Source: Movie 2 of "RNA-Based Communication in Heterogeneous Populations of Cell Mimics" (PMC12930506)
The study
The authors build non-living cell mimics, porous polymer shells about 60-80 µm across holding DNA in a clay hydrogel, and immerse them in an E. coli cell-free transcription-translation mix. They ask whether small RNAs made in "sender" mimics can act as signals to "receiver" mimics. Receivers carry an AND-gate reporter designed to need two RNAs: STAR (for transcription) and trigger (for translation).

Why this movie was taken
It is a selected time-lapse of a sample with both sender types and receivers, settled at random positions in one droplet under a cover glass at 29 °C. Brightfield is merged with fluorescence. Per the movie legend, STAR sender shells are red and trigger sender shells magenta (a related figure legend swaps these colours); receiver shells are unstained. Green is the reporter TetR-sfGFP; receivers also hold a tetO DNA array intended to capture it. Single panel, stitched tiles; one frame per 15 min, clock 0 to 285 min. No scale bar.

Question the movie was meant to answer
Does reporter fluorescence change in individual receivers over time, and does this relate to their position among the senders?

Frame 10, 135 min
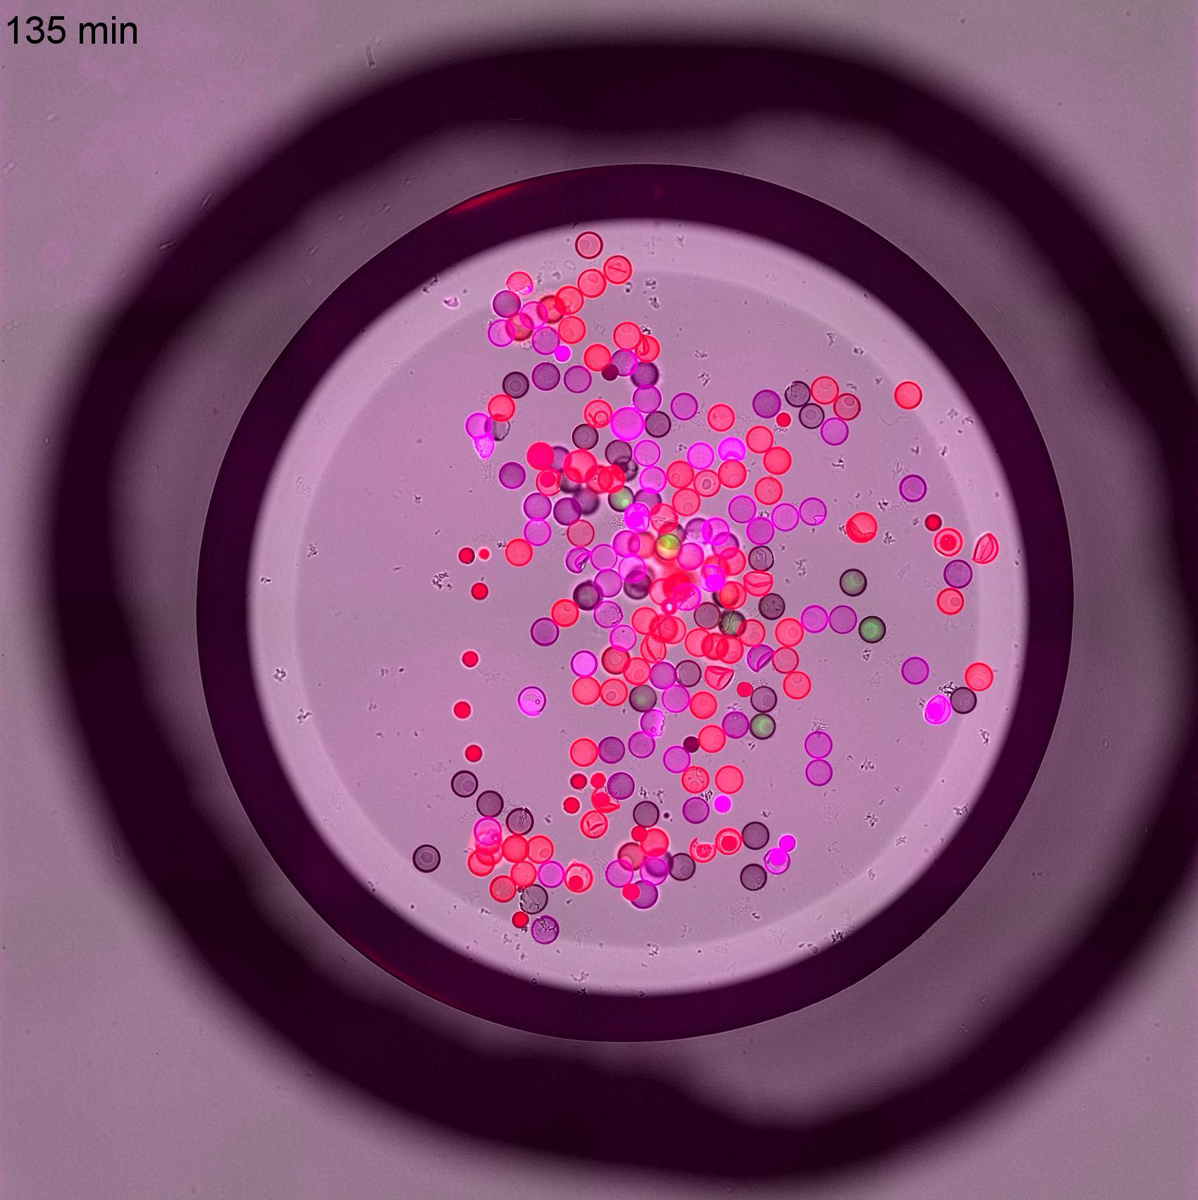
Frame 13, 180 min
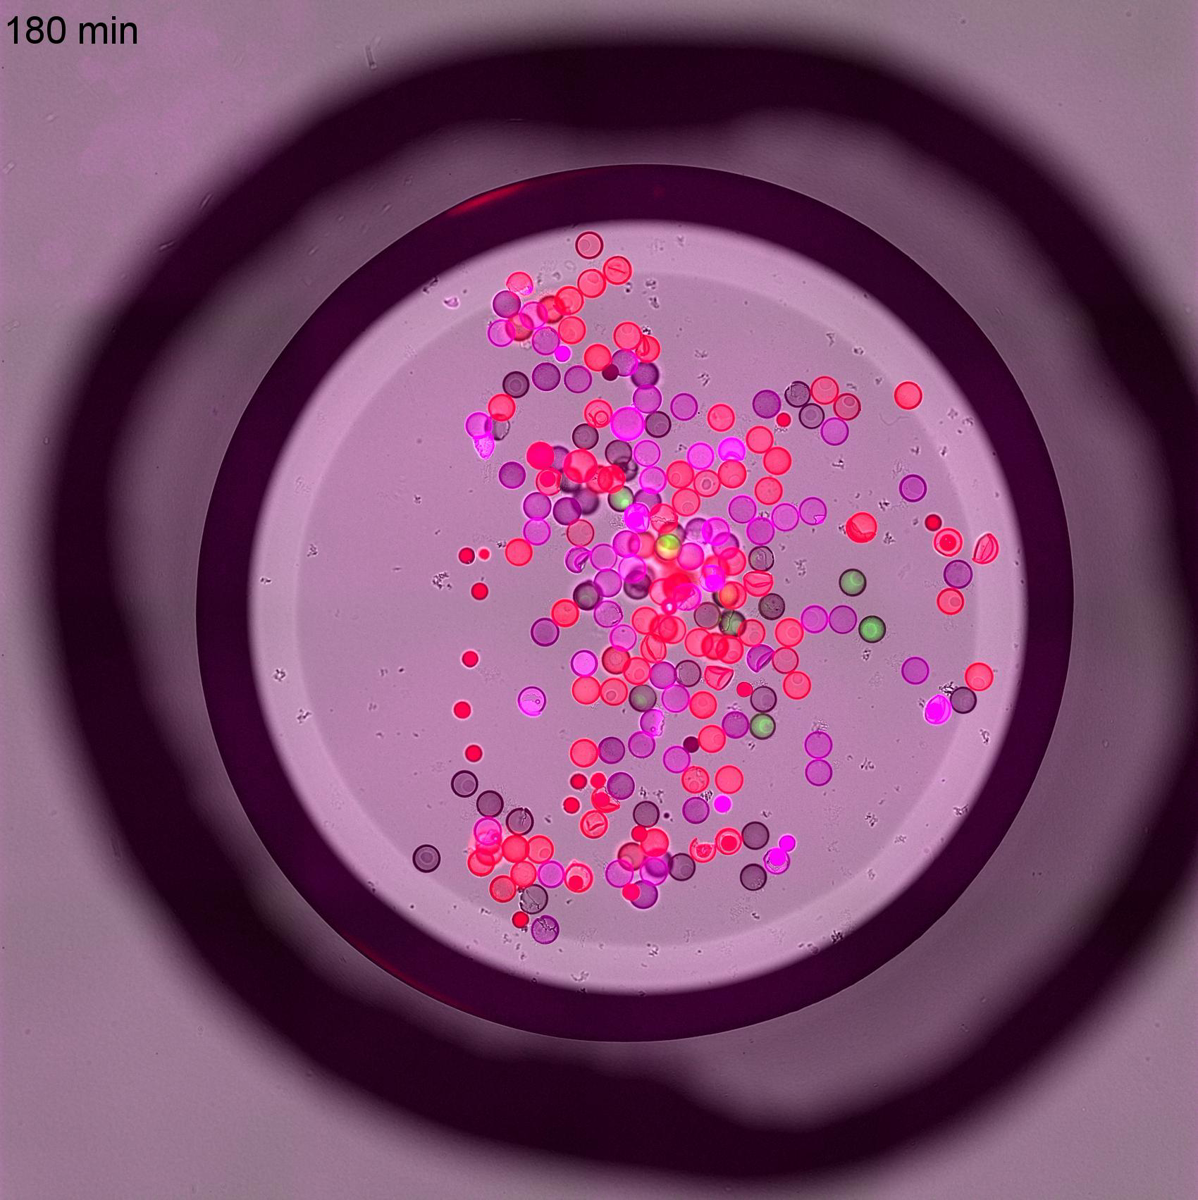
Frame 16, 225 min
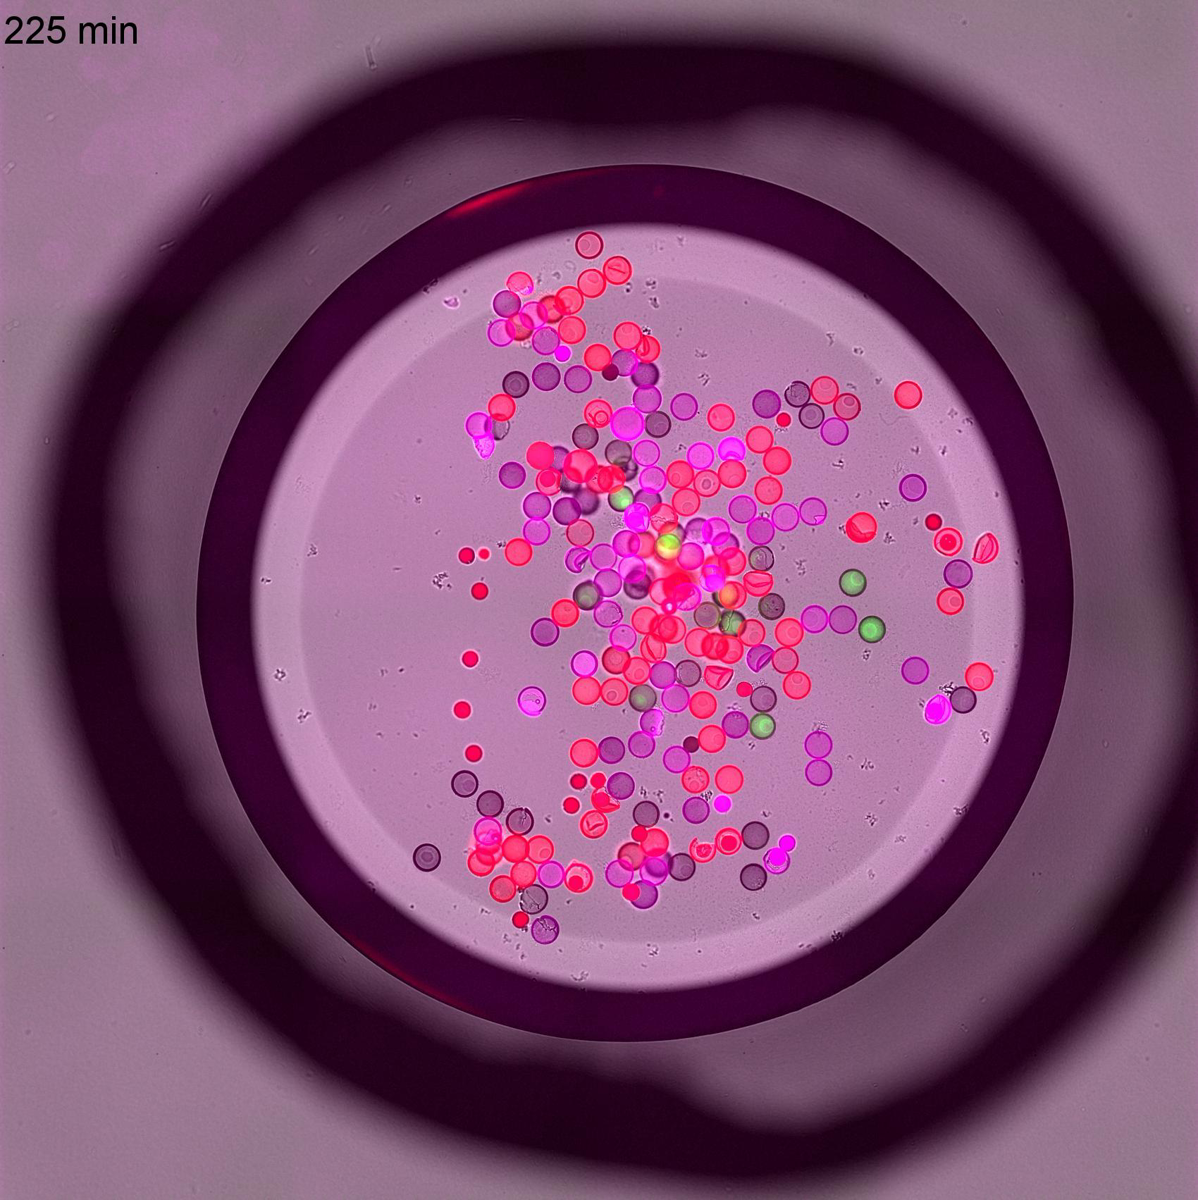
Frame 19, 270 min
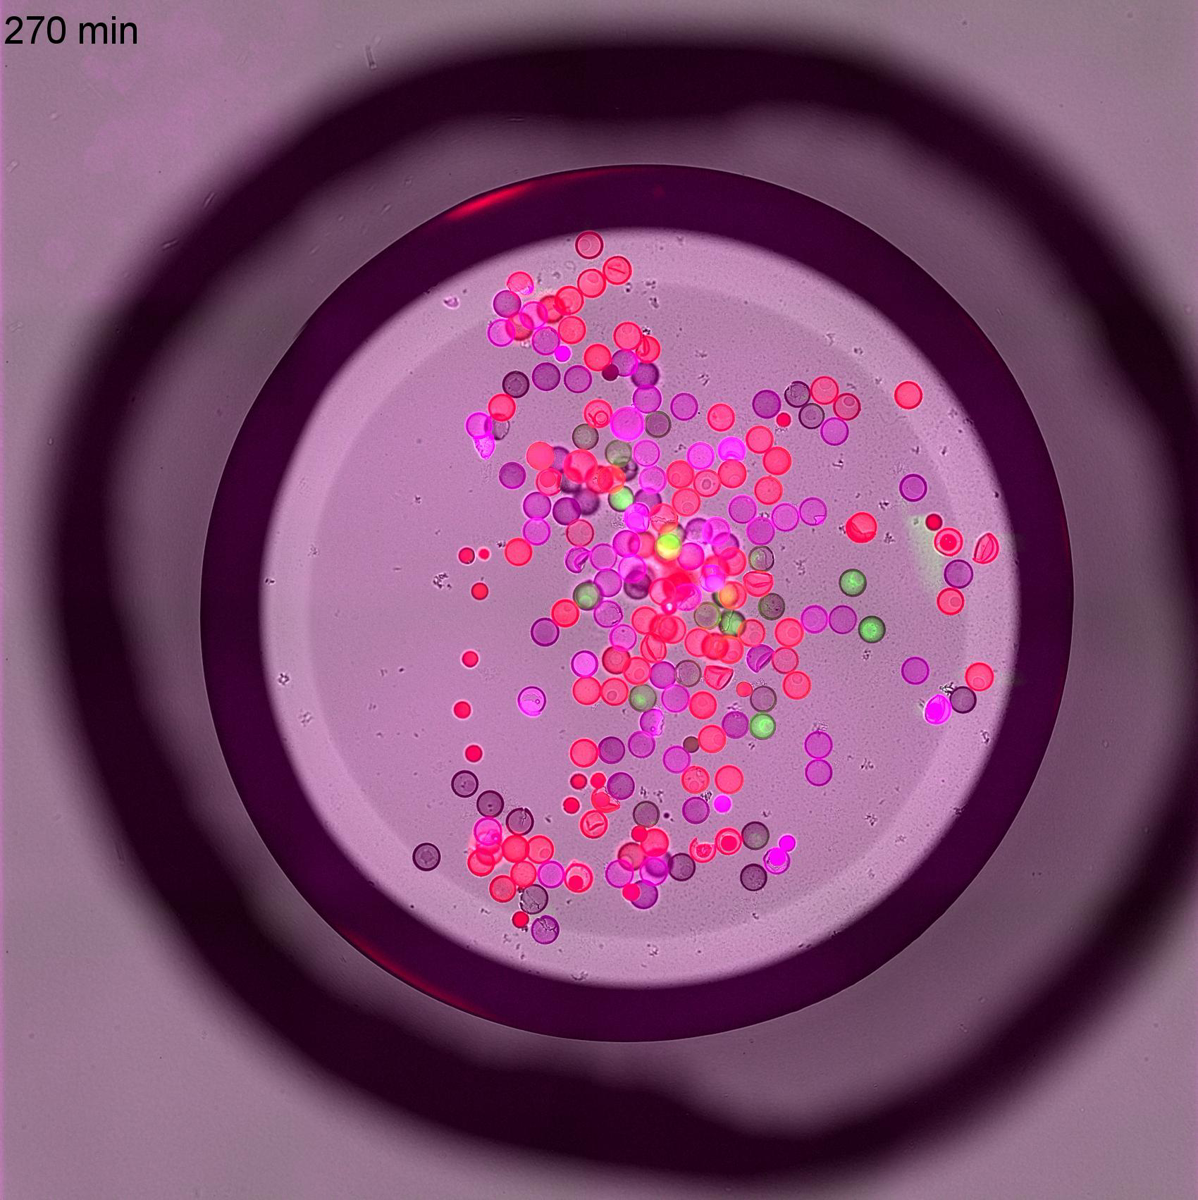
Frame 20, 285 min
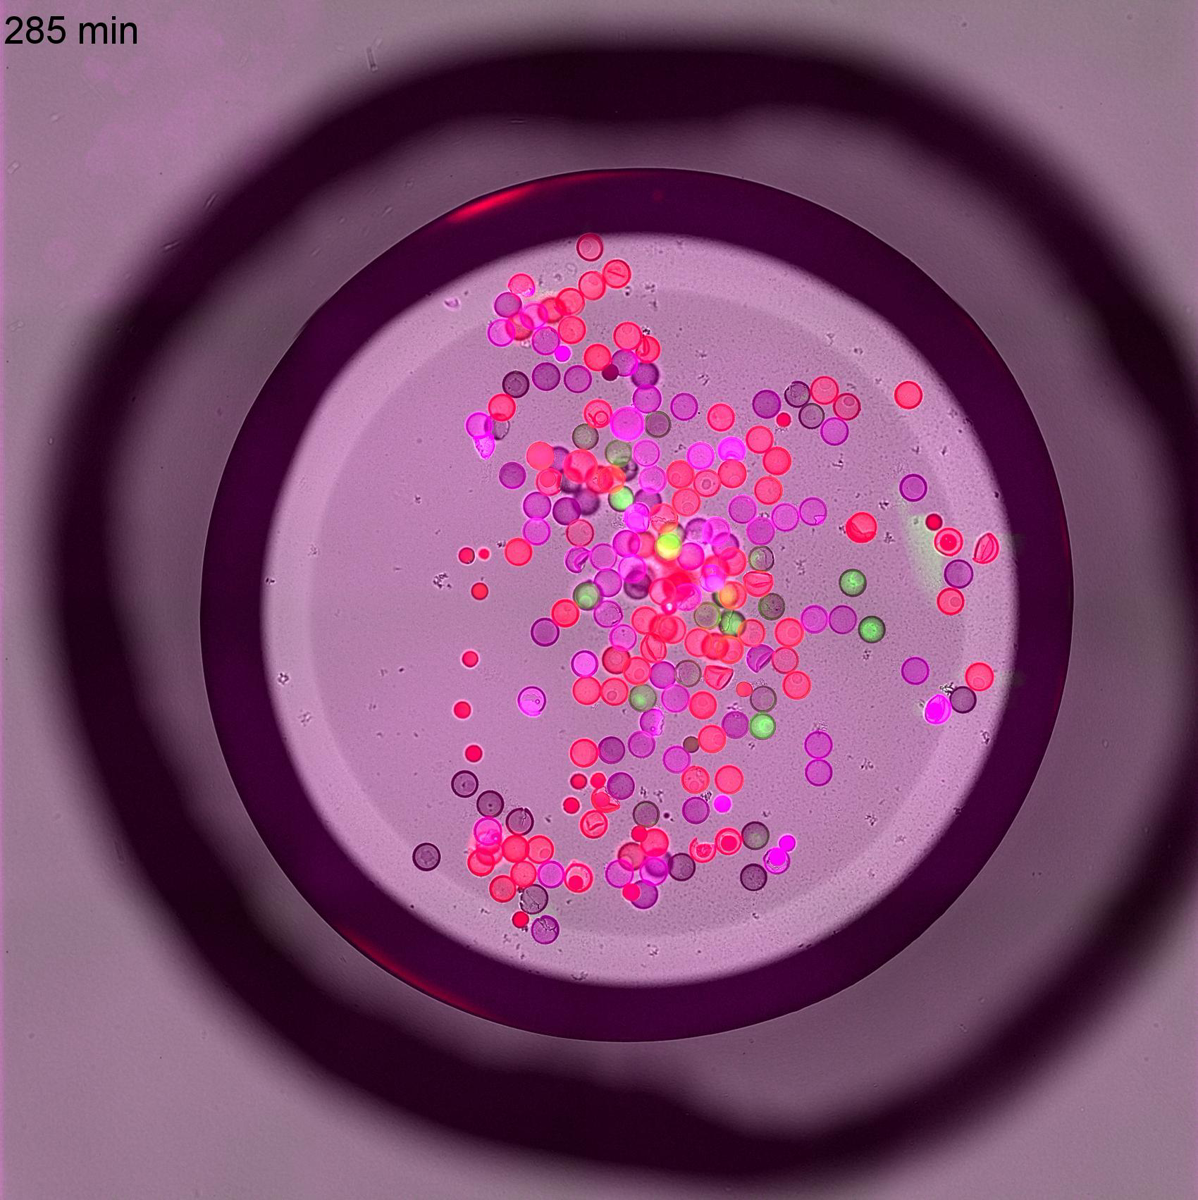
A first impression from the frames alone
Crowd output speeds up after about 210 min while the isolated pair levels off in the same bath. In one shared extract, production would be expected to slow everywhere as resources run down. Instead the slow crowd receivers gain most late, and the upper-crowd receivers come on only then. A density-dependent late phase could arise if sender RNA keeps accumulating locally, for example as RNA degradation saturates, or if early receivers approach tetO capacity and spill reporter to neighbours. The first predicts a rise in reporter mRNA in late receivers; the second predicts reporter protein without it. The movie does not distinguish these.

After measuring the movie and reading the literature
Late second rise in crowded synthetic-cell receivers
In one droplet, receivers in the crowded middle that had been slowing sped up again after about 200 minutes while an off-centre pair levelled off, and green signal then also appeared on many neighbouring sender shells and some solid beads, so the late signal is not purely reporter being made inside each receiver.

The tests that would settle the cause cannot be run here: no mRNA readout, no DNA-free tetO receivers, no second time-lapse. What follows concerns one droplet and a contrast-scaled merge.

The first reader's observation holds. All seven crowd receivers already on had a faster late rate than just before, against neither of the two off-centre receivers. A stricter restart test passes six of seven, four at 210 min and two at 240 min, so the restart is only loosely simultaneous. Mean crowd gain had fallen to 4.3 levels per frame and returned to 9-11.5, while the pair fell to about zero. Of 19 receivers still dark at 195 min, eight then rise. The change is green-specific and not created by clipping. 'Isolated' rests on two receivers, and one bottom receiver also rises late.

Other objects turn green too. Sender rims brighten in 26 of 38 lying within 50 px of an early receiver, but in 3 of 46 at 100-200 px; the preceding window gives 4 and 1. Ten of 23 solid bead-like objects brighten and 13 do not. That they lack DNA is inferred from appearance. This partly meets the first reader's refutation condition, but bright receiver interiors gain 50-88 where central red sender interiors gain about 2.5, so the receiver effect is not erased.

The cause is untested. For receivers that come on late, gain follows closeness to early receivers even after sender number is allowed for, while sender number adds little. That favours reporter protein arriving from neighbours. Several results go against making this the whole story. If tetO sites were full, bright receivers should level off, yet six of seven accelerate. Sender rims brighten visibly after the receivers restart. Bead gain does not follow distance to early receivers. Renewed production from accumulating RNA, or a physical trigger, may explain the restart itself: droplet retraction quickens then and hydrogels become lumpy.

The source paper expects reporter diffusion and capture by nearby receivers, and reports late rises in isolated receivers with falling density correlation. Here correlation rises from 0.38 to 0.57, one sample against a pool of five. Its figures were viewed, with S1-S6 as captions only. The nearest opened earlier paper, PMC6261949, already shows TetR-sfGFP passing to neighbours. What remains new, within a limited search, is the slow-down and restart in one crowd and late green on sender shells and some beads. It is a modest finding, mainly a caution about late readouts.

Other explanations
1. Local RNA build-up or slower RNA decay raising production (about 25%). For: explains the restart in bright receivers; total green increment rises from 45 to 138 per frame; Pearson r of rate with sender number rises from 0.26 to 0.73 (28 receivers, 120 px). Against: in the 19 late receivers sender number adds almost nothing once distance to early receivers is included; it does not predict green on sender shells and beads. 
2. Physical change of the droplet (water loss, concentration, precipitation, gas or volume change) (about 20%; could trigger the restart). For: boundary retraction quickens from about 0.3 to 1.1 px per frame after f14 (rough threshold); hydrogels become lumpy and speckle is visible by eye; green edge patch 125 to 179 from f17; left-right asymmetry of beads. Against: the chamber was sealed against evaporation; automatic background texture showed no clean late rise; response is central. 
3. Display scaling, focus or gain (about 5%). Against: flat background, opposite trends in the same frames, green-only change. The f14-15 jump is larger in some bright receivers (excess 7 in 148 and 150) but 0.1-0.2 in the equally bright pair, unlike a global gain step. 
4. Other or several of these acting together (about 5%), including the pair stopping for its own reasons (template, hydrogel clumping); n=2 cannot tell.

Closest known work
PMC6261949 (opened at passages), nearest: same platform; TetR-sfGFP made in senders spreads to neighbouring tetO receivers and is trapped in patches; without tetO, fluorescence rises in solution; shells are PEG-treated against non-specific protein binding. What is left as new: in one droplet, a slow-down followed by a restart in crowd receivers, and late green on sender shells and some beads. PMC12930506 (source, opened): late rise in isolated receivers and leak controls, reporter diffusion expected; differs in that here the crowd restarts and the off-centre pair levels off. PMC13045365 and PMC11363350 (not opened, openings only): spatial communication between artificial-cell units.

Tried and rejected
Brightfield or focus drift (rejected). Saturation as cause of the pair's plateau (rejected). Shell overlay as the source of bright-receiver interior gain (rejected). tetO saturation as the cause of the restart (came out against: 6 of 7 accelerate). Bead gain falling with distance from early receivers (not found). Partial correlation on all 28 receivers (inconclusive, balance flips with radius); on the 19 late ones it favours distance to early receivers. Automatic background texture as precipitation onset (no clean rise). Movie 1 as control (not a time-lapse). First bead list had mistracked entries, replaced by automatic detection. Receivers 148 and 122 overlap red shells and are less certain. Cannot be run here: mRNA readout, DNA-free tetO receivers, raw 16-bit traces, other time-lapses.

